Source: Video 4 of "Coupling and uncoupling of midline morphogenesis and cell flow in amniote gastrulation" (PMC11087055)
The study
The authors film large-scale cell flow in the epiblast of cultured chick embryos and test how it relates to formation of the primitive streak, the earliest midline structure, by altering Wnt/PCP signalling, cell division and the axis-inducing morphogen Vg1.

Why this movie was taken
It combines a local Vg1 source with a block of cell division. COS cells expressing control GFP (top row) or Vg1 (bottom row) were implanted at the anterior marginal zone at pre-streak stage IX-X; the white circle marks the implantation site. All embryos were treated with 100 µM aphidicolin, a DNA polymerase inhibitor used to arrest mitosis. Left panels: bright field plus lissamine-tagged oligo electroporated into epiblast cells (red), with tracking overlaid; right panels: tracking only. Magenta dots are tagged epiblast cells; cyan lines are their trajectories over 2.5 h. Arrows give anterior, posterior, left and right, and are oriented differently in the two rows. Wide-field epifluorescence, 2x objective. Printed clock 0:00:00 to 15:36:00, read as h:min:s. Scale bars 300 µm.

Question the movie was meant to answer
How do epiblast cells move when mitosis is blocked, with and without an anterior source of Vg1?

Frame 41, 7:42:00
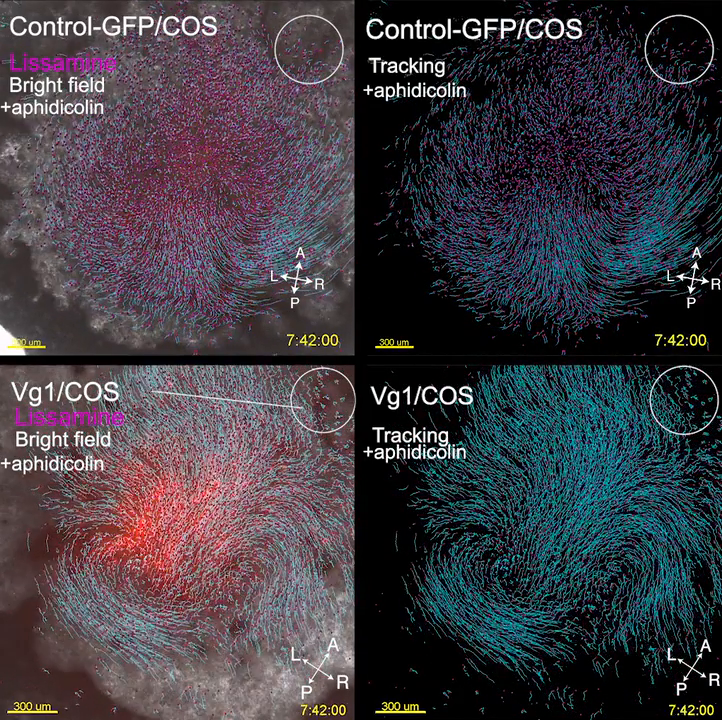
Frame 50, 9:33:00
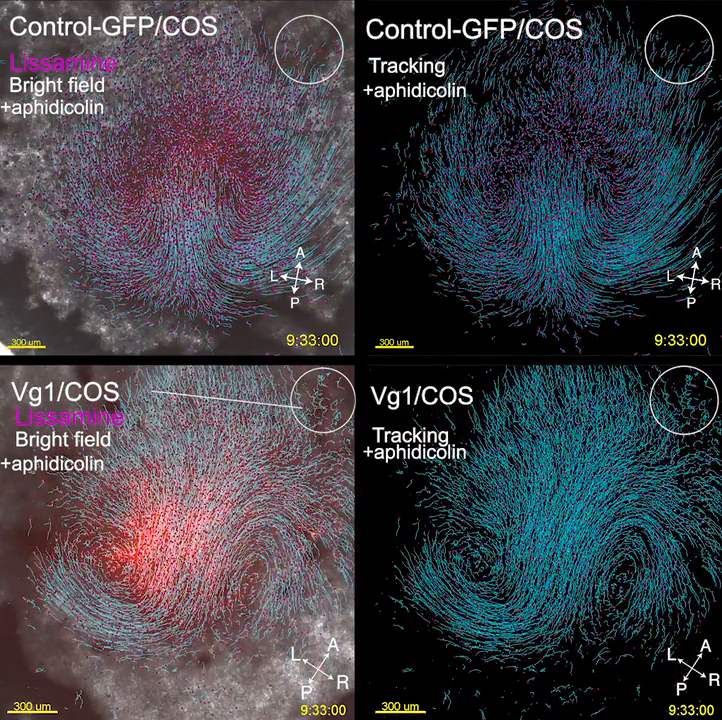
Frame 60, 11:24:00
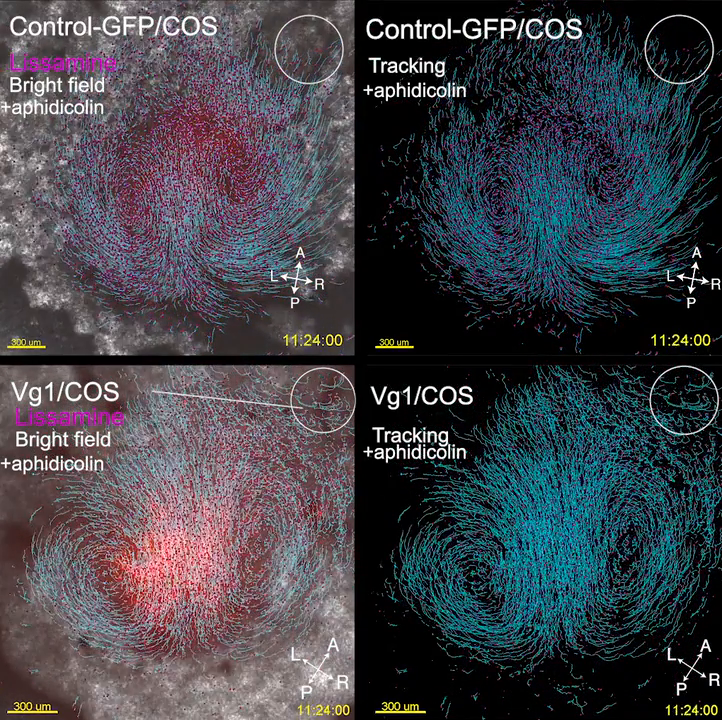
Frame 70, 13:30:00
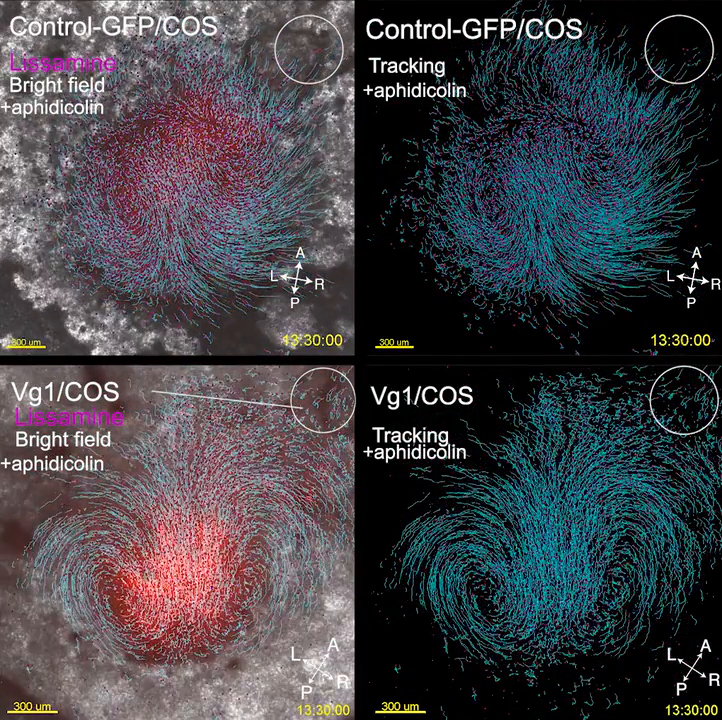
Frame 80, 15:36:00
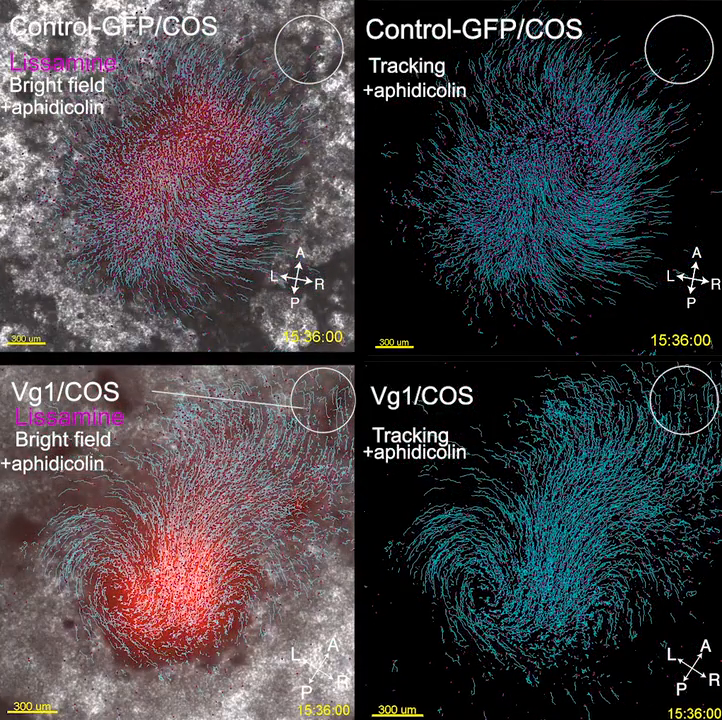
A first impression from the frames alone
A reversed, long-lived whorl pair forms although mitosis should be blocked. Seen: from 7:42 tagged cells stream posteriorly from the anterior side and return anteriorly on both flanks. The loops are near-closed by about 9:30 and persist to about 14:00. The control's pair turns the opposite way. Known: the native polonaise runs anteriorly along the midline, and earlier work links division to the fluidity this flow needs. Inference: anterior Vg1 can set flow polarity, and the sheet can flow over millimetres with little or no division and no visible streak. One embryo, and mitosis is not shown.

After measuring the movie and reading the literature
Vg1 reverses tissue whorls without cell division
In one filmed chick embryo treated to block cell division, a source of Vg1 at the front made the tissue swirl as two whorls turning opposite to normal; this is real, but it is the paper's own published result, already plotted hour by hour.

Not testable here: mitosis itself, any molecular readout of how Vg1 acts, and replicate movies of Vg1 plus aphidicolin.

Before the primitive streak forms, the chick epiblast circulates as two mirror-image whorls with cells running anteriorly along the midline. The first reader saw this inverted in the embryo given anterior Vg1 while division was blocked. 

That is right. In Video 4's Vg1 embryo the left whorl turns clockwise, the right one counter-clockwise, and the stream between them runs posteriorly at about 40-80 um/h from 7:45 to 14:30; the control has the opposite signs and an anterior stream. A fixed-axis test agrees for the central stream at 5 of 5 times in each row. Across movies, polarity is reversed in 2 of 2 Vg1 embryos, one with aphidicolin and one without, and native in 4 of 4 without Vg1, including aphidicolin alone. The claim reaches no further than these six embryos plus the paper's stated n=3.

Some measurements are less tidy. In fixed strips the left-flank return shows only posteriorly, and the right return is nearly gone by 14:30. Video 3 has reversed rotation and a posterior stream, but not a clear return on both flanks. Before about 7 h the Vg1 flow is mostly convergence. Peak vorticity about halves by 14 h in both rows, while mean curl falls more in the control's right whorl, so I withdraw my earlier suggestion that Vg1 does not prolong the flow. The Video 3 control also fades without drug.

The interpretation is supported, largely by the authors' own assays: BrdU 0.19% in Vg1 embryos under aphidicolin against 88% in sham, both streaks diminished, flow in three embryos. Seen: whorl polarity follows Vg1. Untested: how. BrdU reports DNA synthesis, the step the drug blocks, so early divisions by cells past S phase are not excluded, and no phospho-H3 antibody is listed. Faint Brachyury remains at both sites, so a small induced domain may drive the flow.

None of it is new. It is the headline of Figure 4, with hourly streamlines and vorticity in supplement 2 and asterisks marking the opposite direction, the control in supplement 1 and the cartoon in Figure 5C. Figures 2 and 3 and their supplements give arrest alone and Vg1 alone. The Discussion leaves open how the induced flow overrides the native one. The nearest other paper opened, PMC11831138, gives aphidicolin without Vg1. What remains is a transient tilt of the jet in one embryo. Real, correctly read, already published: low score.

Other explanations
1. Display, drift or label artefact: <3%. Rigid drift or rotation cannot give two opposite whorls with a jet; both panels agree. The A-P arrow was read by eye; a flipped label is unlikely because the early jet runs away from the implant circle.
2. Implantation or wounding rather than Vg1: ~3%. Control-GFP COS embryos keep native polarity in 2 of 2 movies.
3. Residual mitosis sustains the flow: ~7%. BrdU argues against continuing cycling; early G2/M divisions are not excluded, but the ~6 h cycle cited in PMC7511600 makes them unlikely to sustain whorls at 8-14 h (inference).
4. A small residual induced mesendoderm domain drives the flow: compatible with the best explanation, ~50% as contributor; faint Brachyury remains. Untested.
5. Passive shrinkage of a non-dividing sheet: ~2%. Early flow does converge, but shrinkage does not set opposite polarity in the two rows; aphidicolin alone keeps native polarity (Video 2, Video 4 control).
6. Embryo-to-embryo variation: ~3%. One filmed embryo per condition and no statistics on flow polarity seen; 2 of 2 against 0 of 4 and the paper's n=3 argue against it.

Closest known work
PMC11087055 (source, opened): the same result in the same movie; nothing of the stated finding is left as new.
PMC11831138 (opened in passages; calls the eLife study its own recent work): nearest other paper. Same drug and flow analysis; bilateral flow absent in 3 of 4 aphidicolin embryos and 0-7 h in 1, ending right-dominant. Cites that ectopic Vg1 modulates flow; no Vg1 + aphidicolin in passages read.
PMC7511600 (review, opened in passages): aphidicolin interferes with rotational flow (Cui 2005), Firmino 2016 fluidity reading, dependence on division unclear. No Vg1 flow experiment seen.
PMC10699781 (opened in passages): active-stress model of chick flows; no match to this experiment seen.
PMC12137940 (searched for VG1/aphidicolin terms, no match).
PMC9691481, PMC9188750, PMC4371885: found, not opened; abstract openings concern Vg1 and streak induction or axis position.

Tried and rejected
Plain PIV locked at zero displacement; subtracting the temporal mean fixed it. Luminance PIV on trails failed because trails stay put. First curl search picked maxima at the clock and frame edge; masked in a check. Shrinkage areas dropped: they depend on trail density and dye redistribution. 'Returns on both flanks' in Video 3, from the arrow plot, withdrawn after the strip test. 'Control vorticity falls by about a third' corrected to a third (clockwise) and a half (counter-clockwise). 'Vg1 does not rescue persistence' withdrawn. Video 3 speeds use an unmeasured scale and Video 2 arbitrary units: only signs are used. Literature searches found only the source for Vg1-reversed flow under mitotic arrest.

